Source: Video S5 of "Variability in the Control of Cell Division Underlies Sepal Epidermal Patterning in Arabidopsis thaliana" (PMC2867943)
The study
The authors film living sepals (the outermost, green, leaf-like floral organs), follow individual epidermal cells and their divisions, and combine this with computer models to ask how the pattern of cell sizes in the sepal epidermis is formed.

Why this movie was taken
It covers the start of sepal formation, to supply a starting template of cells for a model. A wild type stage 2 floral meristem was imaged by confocal microscopy every 6 h for 60 h (11 frames, single panel, volume renderings). Gold: epidermal nuclei (pATML1::H2B-mYFP). Green: cell walls stained with propidium iodide. The coloured dots were added by hand: a cell and all its progeny carry the same colour. Neighbouring flowers were cropped away digitally, and the time points were aligned. A large bright body that appears on the surface partway through is a stray pollen grain, not part of the flower. No clock or scale bar is visible in the frames supplied.

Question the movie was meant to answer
Which cells of the floral meristem give rise to the outer epidermis of the sepal, how many are there, and how are they arranged?

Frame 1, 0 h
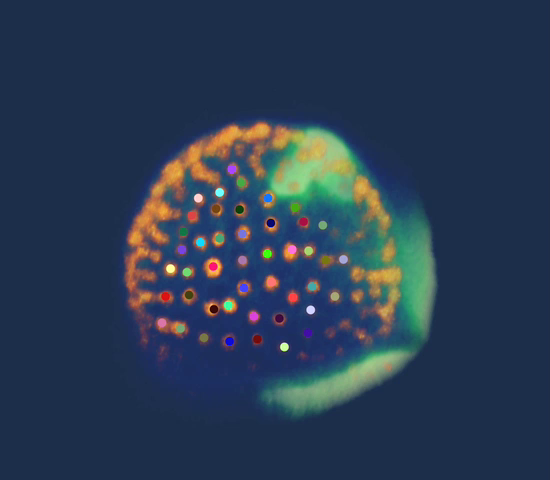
The flower is still a young meristem: a smooth dome with no sepal ridge or furrow setting an organ apart from the centre. Its outermost layer, L1, is a single sheet of small dividing cells. In Arabidopsis generally, these cells divide almost always with new walls perpendicular to the surface, so the sheet expands while staying one cell thick, and L1 descendants form the epidermis of every floral organ. The ATML1 promoter is active in this layer, so H2B-mYFP marks its chromatin and lets each nucleus be followed through division. From other work, four sepals should emerge from the meristem flanks, where local auxin response and growth push tissue outward while boundary cells grow slowly.

About 45 nuclei across the exposed face carry separate colours, one each, so every marked cell is a potential founder of its own clone. They are fairly evenly spaced, with no visible ordering into a sepal territory. Some nuclei appear larger or brighter, perhaps from cell-cycle stage, but one time point cannot show that. The strongly stained patches at the edge, probably damaged or cropped tissue, are not organs.

The tracking will show which of these cells contribute to the sepal's outer epidermis, and whether founders form a compact block, a band or scattered cells.

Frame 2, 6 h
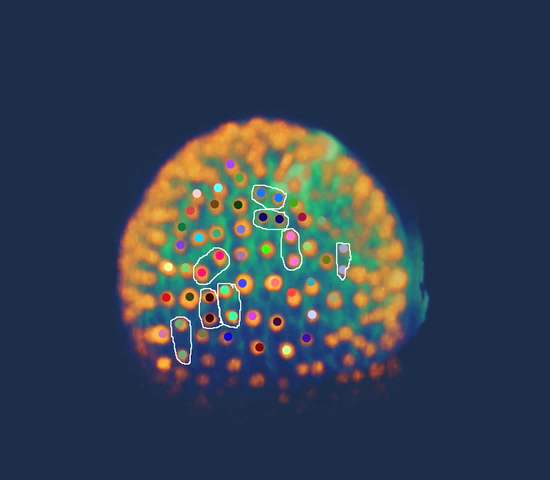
L1 is growing by dispersed, asynchronous division: 8 of the 45 tracked cells divided within 6 h, each replaced by two same-coloured nuclei. If this rate held, the population would double in roughly a day. Every sister pair lies side by side within the surface sheet, as expected for new walls perpendicular to the surface, so each clone widens L1 without leaving it. Five pairs are aligned roughly from the dome's top toward its lower flank, two across that direction and one obliquely; eight divisions are too few to establish a bias.

Several mothers, notably the one with the largest, brightest nucleus at 0 h, had conspicuous H2B-mYFP signal beforehand. This supports the cell-cycle idea: they were probably in G2 with replicated chromatin, although some other bright nuclei did not divide.

Neighbours keep their relative positions, consistent with walls cementing plant cells together. No sepal ridge or boundary furrow is visible yet. The generally stronger nuclear signal may be an imaging difference rather than promoter activation.

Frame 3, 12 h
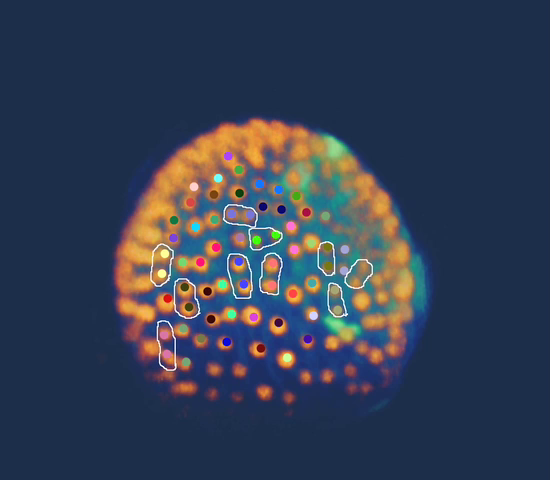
L1 keeps up steady, scattered proliferation: nine more tracked founders have divided, and no earlier daughter has divided again. Seventeen of about 45 founders have now divided in 12 h, so the sheet is on course to double in roughly 26 h, and the cell cycle is clearly longer than 6 h. Several mothers, including neighbouring cells in mid-dome, had large, bright H2B-mYFP nuclei at 6 h, which again suggests G2.

A bias in division orientation is now emerging: 12 of the 17 sister pairs lie along the top-to-flank axis, while the four crosswise pairs cluster near the upper centre. Tissue growth seems to match, because upper cells moved away from lower ones and some flank sisters spread apart, with little widening, although slight tilting could contribute. Probably the flank is elongating, and local growth or wall stress orients the new walls.

Neighbours still hold their order, and no sepal bulge or furrow is visible.

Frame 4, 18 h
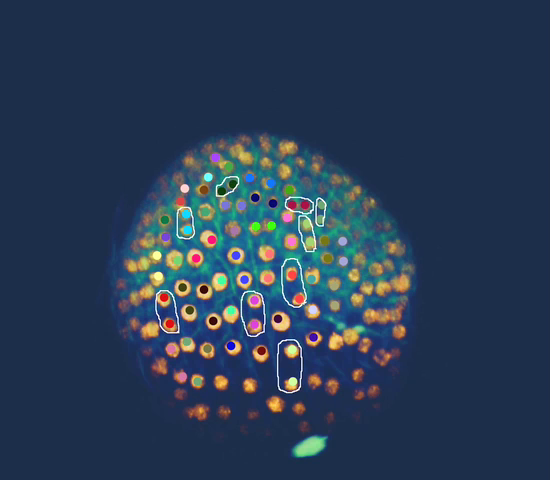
L1 keeps dividing at the same scattered pace: nine more founders have split, bringing the total to 26 of about 45. No daughter has divided again, even among cells at least 12 h old, so their cycle exceeds 12 h. Four of the new mothers, in the middle and lower flank, had large, bright nuclei at 12 h, again fitting G2; their equally conspicuous neighbour remains undivided.

The orientation bias strengthens: seven of the nine new pairs lie along the top-to-flank axis, making 19 of 26, while the one crosswise pair and one oblique pair are again near the top. Growth is now uneven too. Lower-flank sisters have spread apart, whereas upper rows have drawn closer in projection. Probably the flank is elongating and starting to curve outward while the upper cells expand less, but slight tilting could mimic this. No furrow is visible, so a sepal cannot yet be delimited.

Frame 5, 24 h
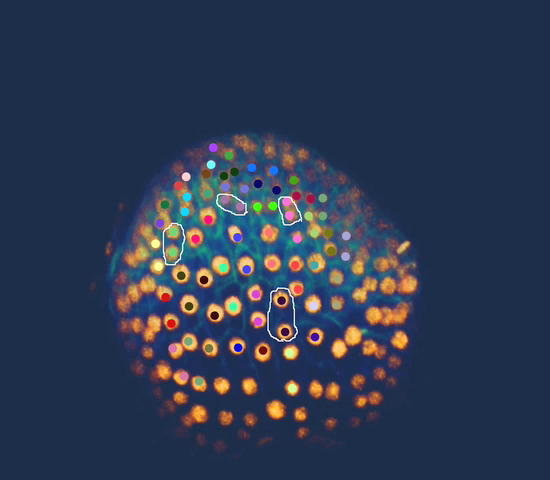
L1 slows but starts a second round of division. Only three founders split, against eight or nine in each earlier interval, bringing the total to 29 of about 45. In addition, one daughter near the upper right has divided again, giving three cells in its clone. That lineage completed a full cycle in under 24 h, while its sister has not divided, so even sisters keep separate timing. At the average rate so far, cell number would double in about 33 h rather than the earlier 26 h, though such small counts fluctuate.

The conspicuous mid-flank nucleus that lagged at 18 h has now split, further supporting G2. Three of the four new pairs lie roughly along the top-to-flank axis; the crosswise one is again near the top.

Mid-flank cells keep separating along this axis with little widening, even where none divided, so expansion continues between divisions. Upper rows crowd further in projection, probably as the flank bulges and turns them away from view, although tilt remains possible. No clear furrow yet delimits a sepal.

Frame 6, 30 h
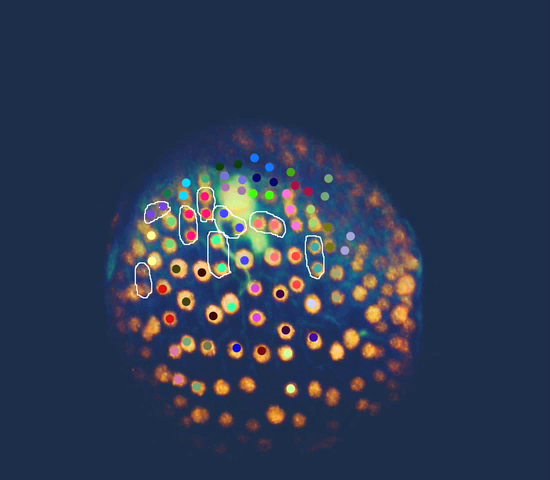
L1 has moved into its second round of division. Five daughters divided, against one by 24 h, while only two founders split, bringing the total to about 31 of 45. With seven tracked divisions, the slowdown at 24 h now looks like a fluctuation.

Second-round divisions are concentrated in the upper mid-flank, while no tracked lower-flank cell divided. One clone reached four cells because both sisters split. In the three new three-cell clones, as in the first, the sister nearer the top went first, so position may influence cycle timing, though the sample is small. Several of the remaining lower sisters have large nuclei and may be in G2.

Four of the seven pairs follow the top-to-flank axis; the crosswise and oblique ones lie higher up or at the side. Upper rows shifted away from nearly stationary lower cells, consistent with continued flank elongation. Several uppermost founders are no longer marked, probably because they turned from view. The pollen grain hides part of the upper flank, but no clear furrow is visible.

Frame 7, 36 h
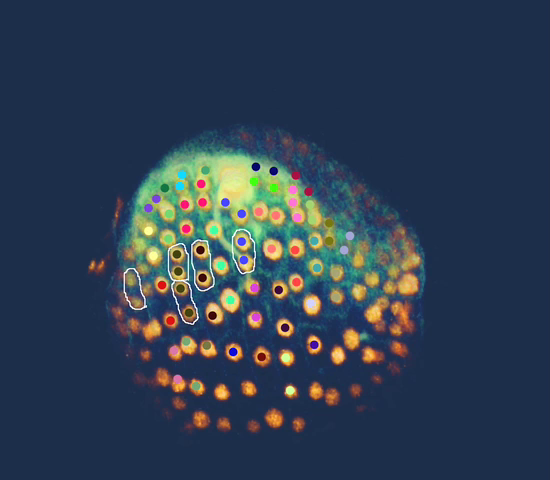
L1's second round of division is spreading down the flank. Four daughters split and no founder did, bringing repeat divisions to ten. Both sisters of one mid-flank clone divided, and an upper sister beside them did too. A lower sister that lagged at 30 h also split, so its clone reached four cells within 6 h of its sister's division. Its large nucleus beforehand supports G2, though two similar lagging sisters still wait. The upper sister went first in all five clones whose order is resolved, consistent with a cycle-timing gradient; no tracked lower-flank cell divided.

All four pairs follow the top-to-flank axis. The sheet lengthened by about 6% along this axis with little widening. Upper rows moved up and the lowest row moved slightly down, so the lower flank stretched as well (about 5%). Expansion is therefore not confined to the zone where cells are dividing.

The upper flank now has a rounded, strongly stained rim, and six more uppermost founders have lost their marks. Probably an early sepal bulge is turning them from view, but pollen and diffuse propidium iodide signal obscure any furrow.

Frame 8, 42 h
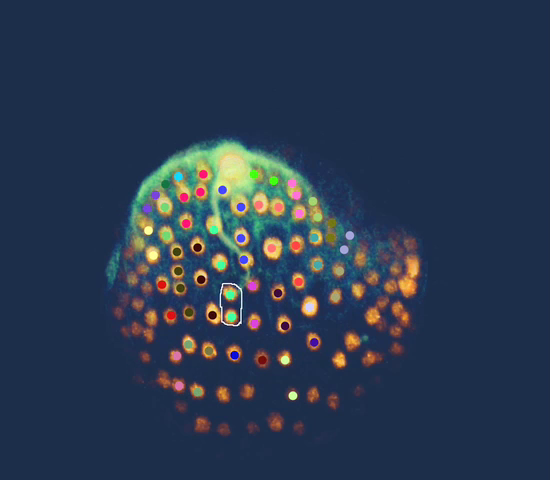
L1 cells keep expanding while division almost stops. Only one tracked cell split, fewer than in any earlier interval, though so small a count may be chance, yet the flank still lengthened by about 6%, as in the previous interval. The divided cell is one of the lagging lower sisters in mid-flank, so its clone now has four cells. Its large nucleus at 36 h again fits G2, and the new pair follows the top-to-flank axis. One similar sister still waits. Prolonged G2 is the simplest explanation; early endoreduplication, which produces giant cells in sepals, is possible but untested here.

Upper-flank cells moved upward while mid- and lower-flank cells barely shifted. The upper flank now ends in a smoother, more distinct rim, probably the emerging edge of the sepal bulge. At one side the rim no longer runs smoothly into the rest of the flower: the outline dips into a notch, with the outermost tracked clones at its edge and a group of unmarked nuclei beyond it. This is probably the boundary with a neighbouring lateral sepal, although loss of signal from deep cells could exaggerate it.

Three more uppermost founders lost their marks, as did one cell of a two-cell clone whose sister remains just below the rim, so cells are probably turning over this edge. No furrow shows at the flank's base, so the founder set is not settled.

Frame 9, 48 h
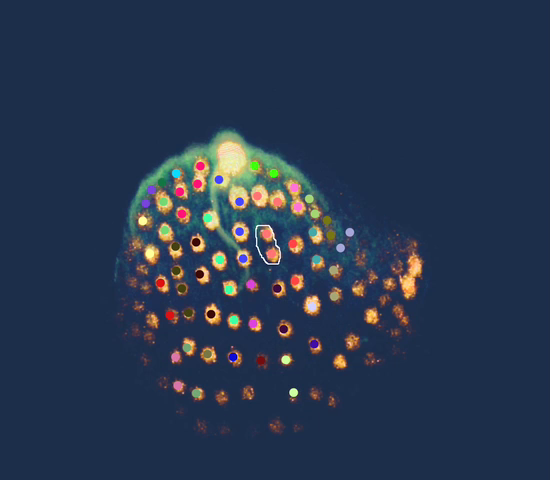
The flank keeps elongating with almost no division, a second successive interval of only one tracked division, so the slowdown after 36 h now looks less like chance. Elongation itself is easing too, to about 4% from 6%. The newly divided cell is the last of the two lagging lower sisters. Its clone now has four cells, and repeat divisions total twelve. That cell's large nucleus was therefore more likely in prolonged G2 than committed to endoreduplication, since endoreduplicating sepal cells normally stop dividing. The new pair again lies roughly along the top-to-flank axis, slightly tilted.

The sisters born by 42 h have clearly moved apart. Upper rows shifted further upward while lower-flank cells stayed nearly still, but spacing grew by a similar few percent in the middle and lower flank, so no gradient of growth toward the rim is resolved. One conspicuous mid-flank founder is still undivided, in long G2 or possibly early endoreduplication, which brightness alone cannot resolve.

The side notch has deepened, setting the bulge more clearly apart from the group of nuclei beyond it. The uppermost cell of one three-cell clone lost its mark, probably by turning over the rim. Nearly all other clones remain traceable below it, though no basal furrow yet fixes the sepal's lower boundary.

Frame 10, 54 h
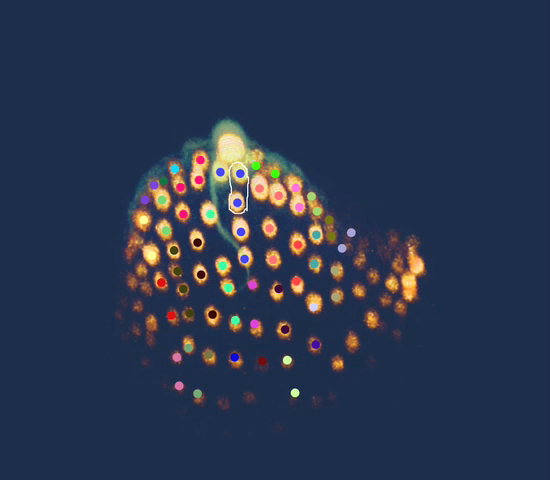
The upper flank keeps elongating mainly by cell expansion, and it has now entered a third round of division. In the central clone, which already had four cells, the upper-middle cell split, giving five. Only one tracked cell divided for the third interval running, so cycling is now slow overall. Elongation has slowed too, to under 2% over the tracked sheet, and is confined to its upper and middle part. The central lineage has kept going near the rim while several lower-flank founders have not divided at all. A founder at the rim's side edge has not divided either, so distance from the rim cannot alone set cycle timing. The mother's large nucleus at 48 h again fits G2, and its daughters lie along the top-to-flank axis. They are already well separated, suggesting an early split within the interval, although the pollen grain partly obscures the upper one.

The pair born by 48 h has also moved apart without dividing. Rim cells shifted slightly upward while lower cells stayed put. The conspicuous mid-flank founder remains undivided, so long G2 and endoreduplication both stay open.

No clone lost marks over the rim. Unmarked nuclei beside the pollen grain, beyond the tracked clones, mean the founder set's upper limit is still unresolved.

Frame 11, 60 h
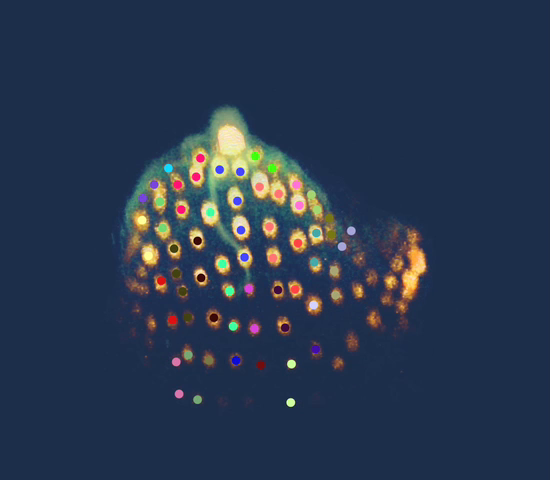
L1 made no tracked division in this interval, the first without one, so expansion alone accounts for the growth seen. Several upper cells, including members of two clones near the rim, have large, bright nuclei and may be in G2. The conspicuous mid-flank founder is still undivided.

Rim cells shifted slightly upward while the lowest cells moved downward and sister pairs in the middle and lower flank spread apart. The sheet lengthened by about 5%, much the same in its upper and lower parts, so the lower flank is probably elongating again after its pause, although tilt or alignment could produce the same shift. Stronger propidium iodide signal, perhaps partly from staining, shows the upper flank as a smooth, shield-like bulge, probably the young sepal, still set off at one side by the notch. One more founder, which had never divided, lost its mark at its upper side edge.

About 29 clones, totalling some 64 cells, remain marked, all in coherent patches with neighbour order kept. The sepal's outer epidermis therefore probably arises from a compact transverse band, roughly eight to ten founders wide, rather than scattered cells. With no basal furrow visible, the band's height and the exact founder number stay open; the lowest clones may form tissue below the sepal.

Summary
The sepal's outer epidermis grows from L1, the flower's surface sheet, by in-plane division and expansion, with cell walls preserving neighbour order. At 0 h 45 tracked founders covered a smooth dome. By 18 h, 26 had divided once each, at scattered times. About three quarters of the 44 tracked divisions placed sisters along the top-to-flank axis. The clones kept to the end spread about twofold along this axis and only about 1.1-fold across it; the widening was in the upper flank (about 20%), with almost none below.

From 24 to 36 h a second round of division began in the upper mid-flank and spread downward. A rounded rim appeared by 36 h and probably turned uppermost cells from view. After 36 h division nearly stopped, with one tracked event per interval and none in the last. Elongation continued but also slowed, from about 1.75-fold in the first 36 h to about 1.15-fold in the last 24 h. A notch opened at the bulge's side by 42 h, probably the boundary with a lateral sepal. By 60 h a shield-like bulge, probably the young sepal, carried most of the 29 remaining clones (64 cells). Auxin maxima and CUC1-expressing boundaries, known from other work (PMC11246466), probably position this bulge, but neither was imaged.

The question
The movie answers it partly. The outer epidermis probably comes from a compact transverse band of L1 cells on the meristem flank, not scattered cells. The 0 h frame shows this band's founders, and the 48 and 60 h frames show their progeny as coherent patches below the rim. About eight to ten founders, side by side across mid-dome at 0 h, supply the band's width, in several rows. The side notch suggests where the band ends on one side. The 29 clones visible at 60 h include perhaps 20–25 sepal founders, if the lowest row lies below the sepal. Without a visible basal furrow or later stages, height and exact number stay unsettled. Cells lost over the rim leave the upper limit open.

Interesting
1. The middle of the flank proliferates most. Fourteen founders were never seen to divide: four in the lowest row, one in mid-flank, and nine at the top or upper side that later lost their marks. None of the six topmost divided in the first 24 h, against 29 of the other 39. Within the band, the upper sister divided first in all five clones whose order was resolved. Slow cells above may belong to the sepal–meristem boundary. Moderately sure; test with CUC1, auxin-response and cyclin reporters in more flowers.

2. One mid-flank founder never divided in 60 h. Its nucleus was small beside its neighbours' at 12 h, enlarged by 30 h and then stayed large. It could be in prolonged G2 or an early endoreduplicating cell, a future giant cell. Low confidence, because a similar-looking sister later divided; test by measuring DNA content and following it to maturity.

3. Division fell about tenfold after 36 h while elongation fell by roughly 60%. This is unlikely to be the normal end of division: other sepals filmed every 6 h in this study, a young lgo-1 bud and older wild type ones, kept dividing for 48–72 h. A temporary pause, or stress from imaging or staining, is more likely, but the cause is untested. Test by comparing division frequency in flowers imaged once at matched stages, and by segmenting walls to measure cell area.

